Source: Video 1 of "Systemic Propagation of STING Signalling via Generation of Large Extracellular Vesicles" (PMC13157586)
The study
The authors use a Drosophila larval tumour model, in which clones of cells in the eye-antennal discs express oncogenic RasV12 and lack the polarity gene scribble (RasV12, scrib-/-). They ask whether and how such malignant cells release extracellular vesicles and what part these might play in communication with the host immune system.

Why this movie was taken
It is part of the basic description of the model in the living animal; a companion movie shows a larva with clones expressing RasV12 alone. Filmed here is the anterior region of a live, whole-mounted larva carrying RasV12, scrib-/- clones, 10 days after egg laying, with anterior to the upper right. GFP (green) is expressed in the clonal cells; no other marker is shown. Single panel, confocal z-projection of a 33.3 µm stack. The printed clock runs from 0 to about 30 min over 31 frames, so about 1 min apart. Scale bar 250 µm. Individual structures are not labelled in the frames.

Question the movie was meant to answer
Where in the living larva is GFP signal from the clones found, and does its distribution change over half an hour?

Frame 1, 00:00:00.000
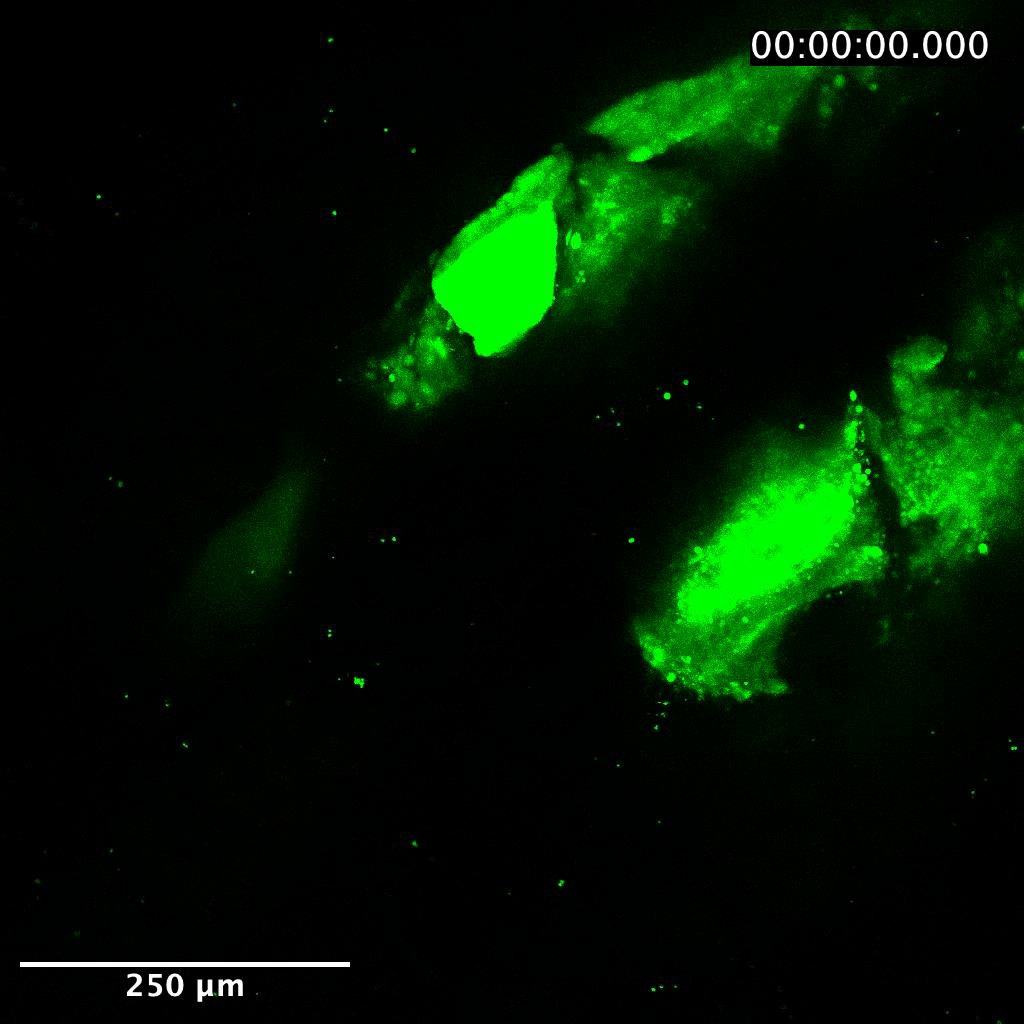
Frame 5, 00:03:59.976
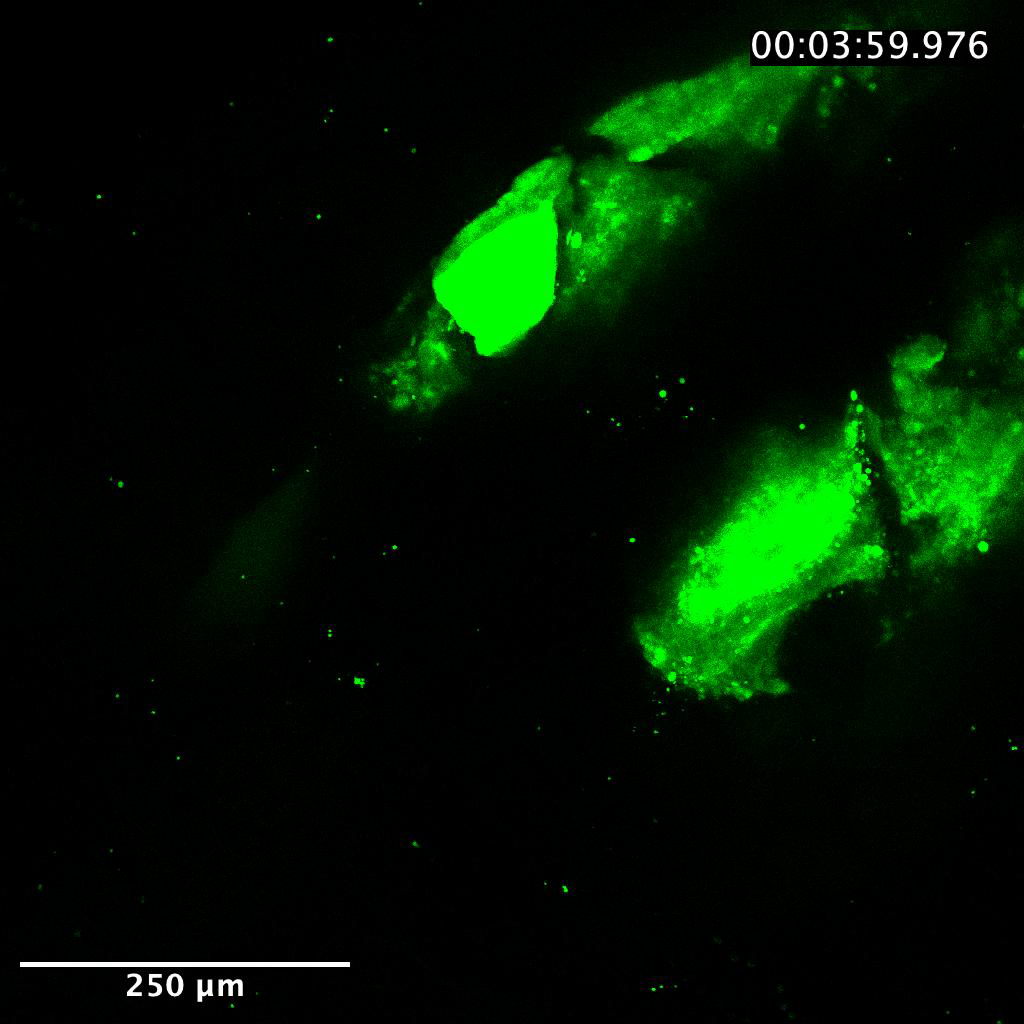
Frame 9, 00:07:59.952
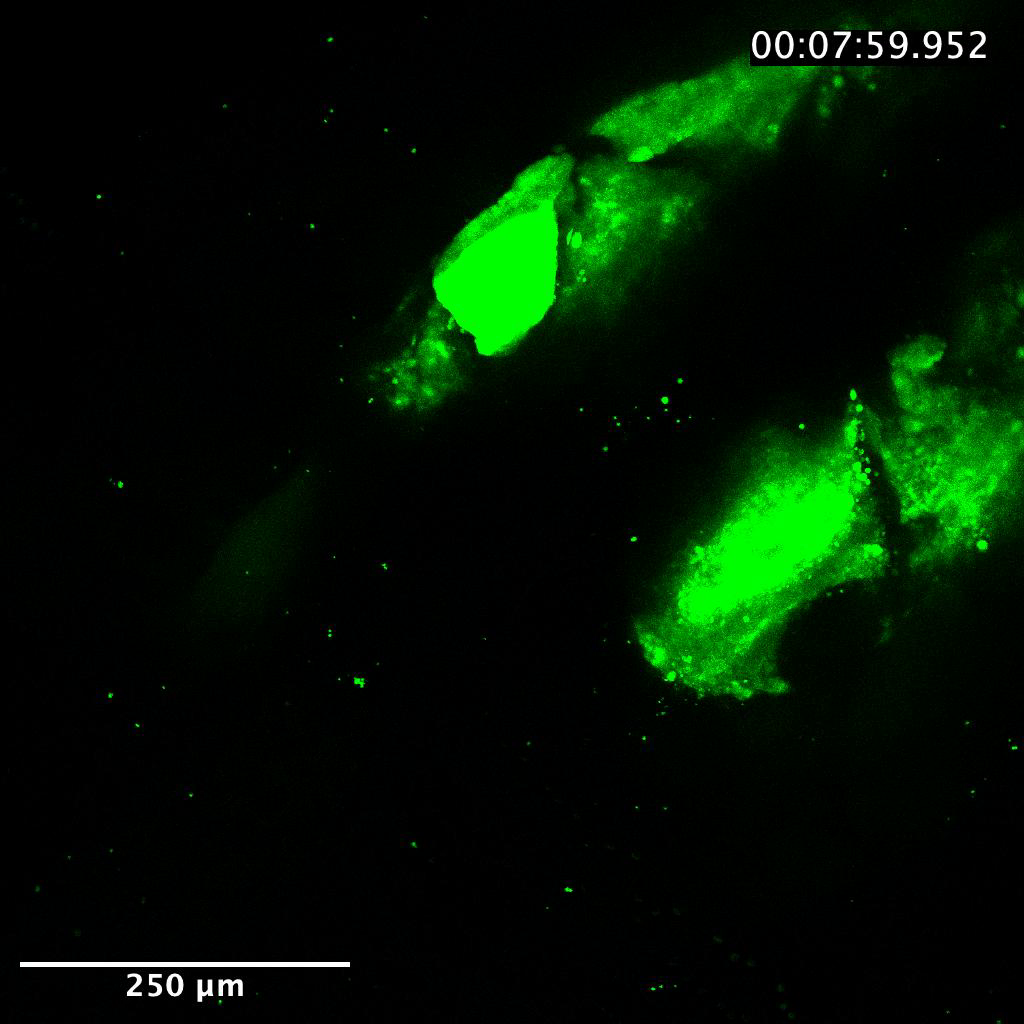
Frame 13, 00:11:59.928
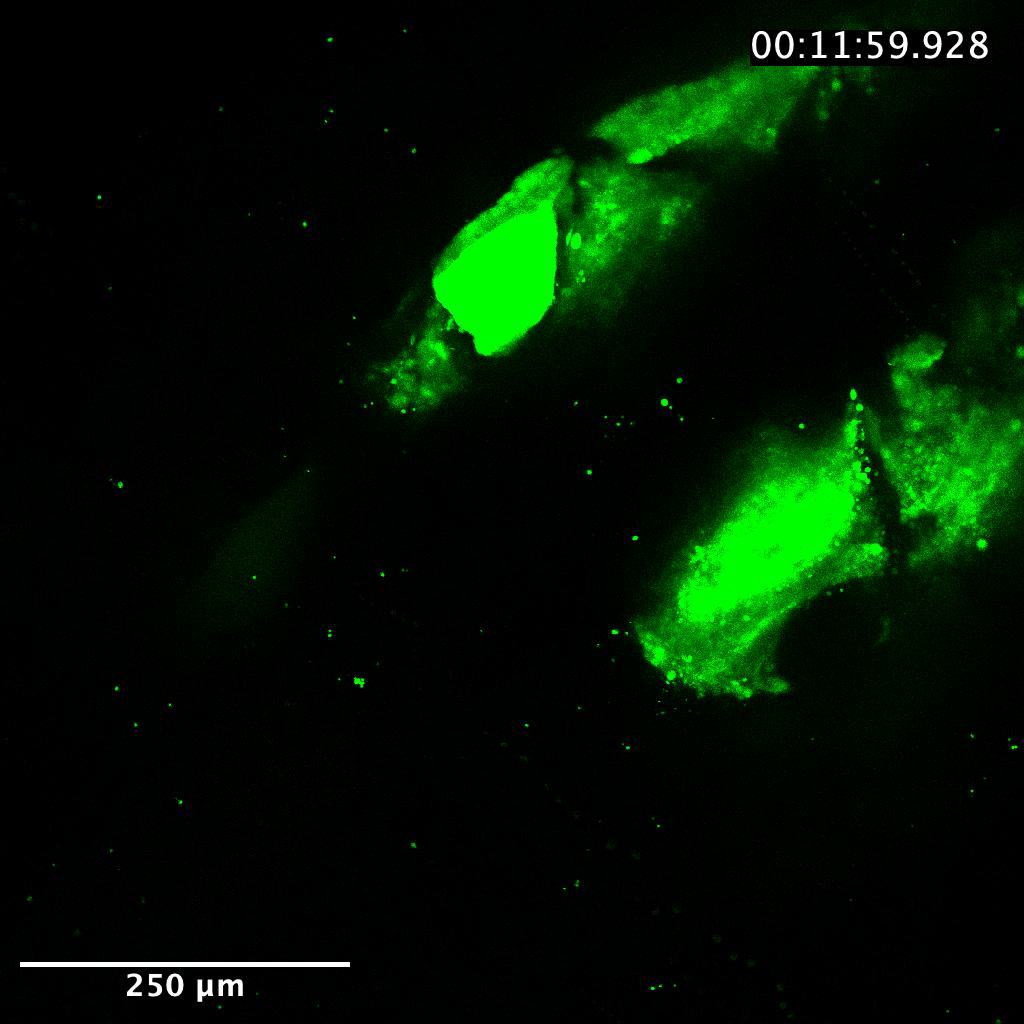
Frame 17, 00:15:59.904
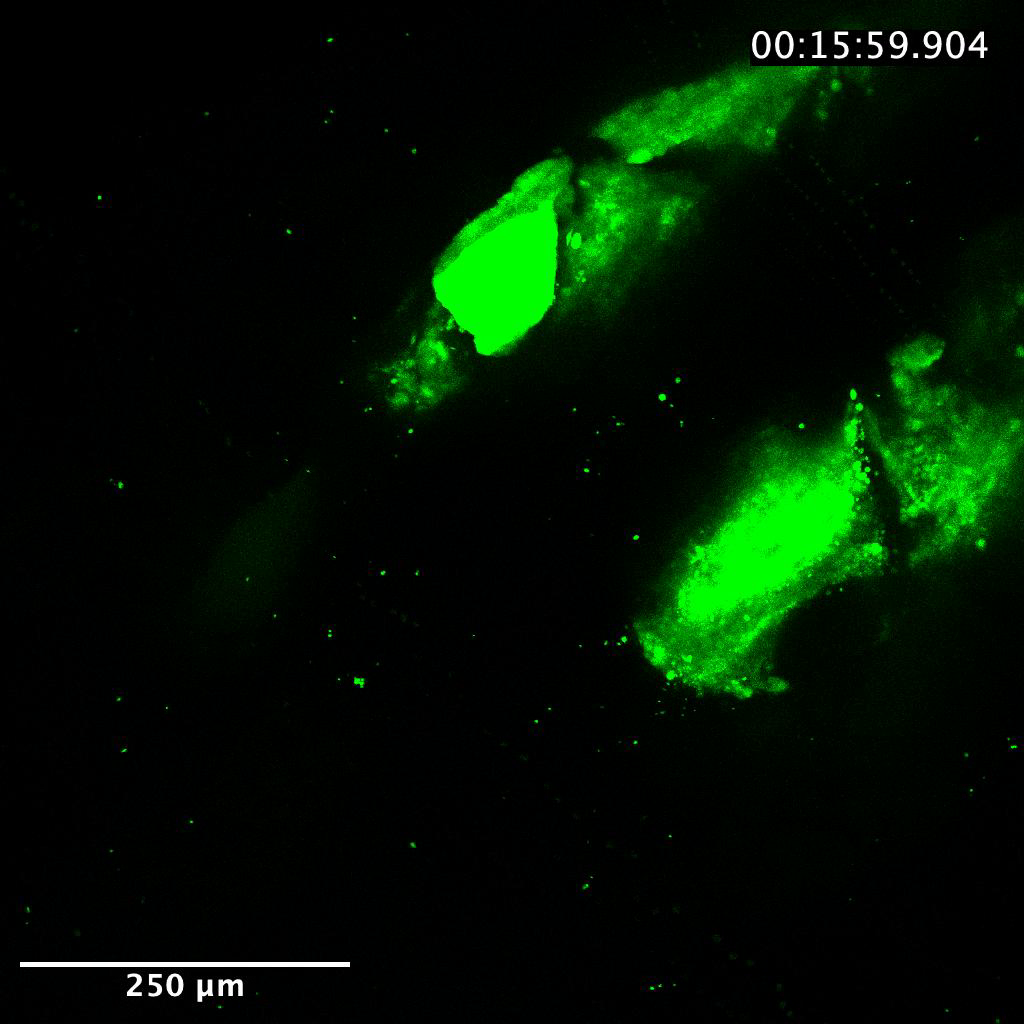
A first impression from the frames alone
One punctum travels against the general posterior drift and turns forward late. Frames: this punctum moves slowly sideways and forward, about 45 µm in total. It covers only a few micrometres in the first 8 min, but close to 20 µm in the last 6 min, when its course bends more anteriorly. Most other movers go posteriorly. Inference: a persistent counter-directed path that turns and quickens is harder to explain by one common current than by a crawling cell. A GFP-carrying haemocyte heading toward the tumour is an attractive guess, but a local eddy or return current could also do it.

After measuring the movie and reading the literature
One GFP particle drifts forward, probably passively carried
One glowing particle behind a fly-larva tumour really does drift sideways and then forward while most others drift back, but it tumbles and has neighbours going the same way, so it is more likely loose material carried by local fluid than a crawling immune cell, although no flow was measured directly.

No direct flow measurement exists here, and the test for coherent local motion came out against: velocities of particle pairs are uncorrelated at every separation. What follows is therefore a favoured reading, not a demonstrated mechanism.

Tumour clones in this larva shed GFP-bearing particles into the body cavity. The first reader picked one that runs counter to the rest and wondered about an immune cell heading for the tumour.

The path is real for this one particle. In 31 of 31 frames it travels 49.6 µm net, 46 µm of it anterior, with 7.4 µm in the first 8 min and 20.9 µm in the last 6. Fixed specks move only a few micrometres. The quickening is weak: p is 0.011-0.019 before allowing for the particle having been picked, path length hardly rises, and the turn is irregular. Its direction is uncommon (7 of 52 mobile tracks end clearly forward, 28 backward); its displacement ranks 8th of 57.

Passive carriage is favoured for three reasons. In frames 25-31, 3 of 3 tracked mobile puncta within 90 µm also go forward, two of them closely along its course; a fourth, seen by eye, goes backward. A dim companion moves 25 µm forward with it in frames 15-26, and no neighbour occupied the early place late or the late place early (0 of 8 frames each). Yet against a shifted-path null its company is not significant (p = 0.07). Finally, the doublet tumbles, about 40 degrees per frame, unrelated to travel; three elongated fixed objects turn 2-17 degrees. The other elongated mover, which goes backward, tumbles alike (37 degrees). Tumbling speaks against crawling but not against a floating cell, and no crawling cell was available for comparison.

So the reader's refutation test is partly met. Crawling is also unlikely on prior grounds: larval circulating macrophages are described as captured at damage rather than chemotaxing through the body cavity (PMC13614384). A haemocyte floating with swallowed GFP stays possible, since the paper shows haemocytes holding such particles (Fig. 2a).

The paper calls the particles freely floating and analyses no paths in the text read; Figs 1, 2 and 7 show none. The RasV12-alone movie gave 0 far-moving tracks against 26 here, but its brighter background makes it a poor negative.

Seen: the path, the tumbling, some co-movers. Untested: the fluid motion, the identity, the cause. The claim covers this particle only. An ordinary result.

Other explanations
1. Haemocyte carrying ingested GFP, floating passively: about 18%. For: Fig. 2a shows a haemocyte holding GFP+ particles, and a doublet could be two inclusions; tumbling fits it equally. Against: only that no cell body is visible, which unlabelled cells would not show. The companion, up to 15 µm away, is probably not in the same cell.
2. Haemocyte crawling toward the tumour: about 5%. For: persistent course, faster net progress late, counter to most movers, incoherent surrounding motion. Against: tumbling axis, late co-movers, and the statement (citing Babcock 2008) that larval circulating macrophages do not chemotax through the hemocoel (PMC13614384). No crawling cell was available as a positive control, and protrusions of an unlabelled cell would be invisible.
3. Motile tumour cell: about 2%. 6 x 4 µm with blur is small; nucleus not testable.
4. Specimen drift, focus or track swap: about 3%. Against: immobile objects and the recognisable doublet in all frames.

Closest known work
Nearest: PMC13157586 (source; opened): freely floating GFP+ particles in this very movie. Left as new: only one particle's measured path and its likely passive carriage.
PMC13614384 (opened): states, citing Babcock et al. 2008, that larval circulating macrophages do not chemotax through the hemocoel but adhere by capture. Same question about haemocytes; no particle tracking in the passages read.
PMC3885817 (review; opened): larval circulating haemocytes less motile than pre-pupal; RasV12 scrib-/- tumours recruit circulating haemocytes. No particle paths in the passages read.
PMC10036482 (not opened; abstract listing): particle tracking of haemolymph in grasshopper wings, complex local flow; different insect and organ.

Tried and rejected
Specimen drift: immobile puncta move too little.
Global current reversal: median anterior velocity stays near -0.3 µm/min after frame 6.
One coherent flow field: pair cosines about 0, not shown. Target pairs at 40-80 µm average 0.22 (n = 29), farther ones -0.16 to -0.18; overlapping windows, so not independent.
Jitter against brightness as a size test: no relation (Spearman -0.08, p = 0.59).
Companion as proof of shared flow: p = 0.07.
Second reversing particle at far left (tracks 49 and 286): link gap of about 25 px, not relied on.
Video 2 as a negative control: 0 far-moving tracks, but sensitivity there is unproven.
Automatic links of faint puncta may contain swaps; track counts depend on linking (52, 57 or 87 mobile tracks by rule).

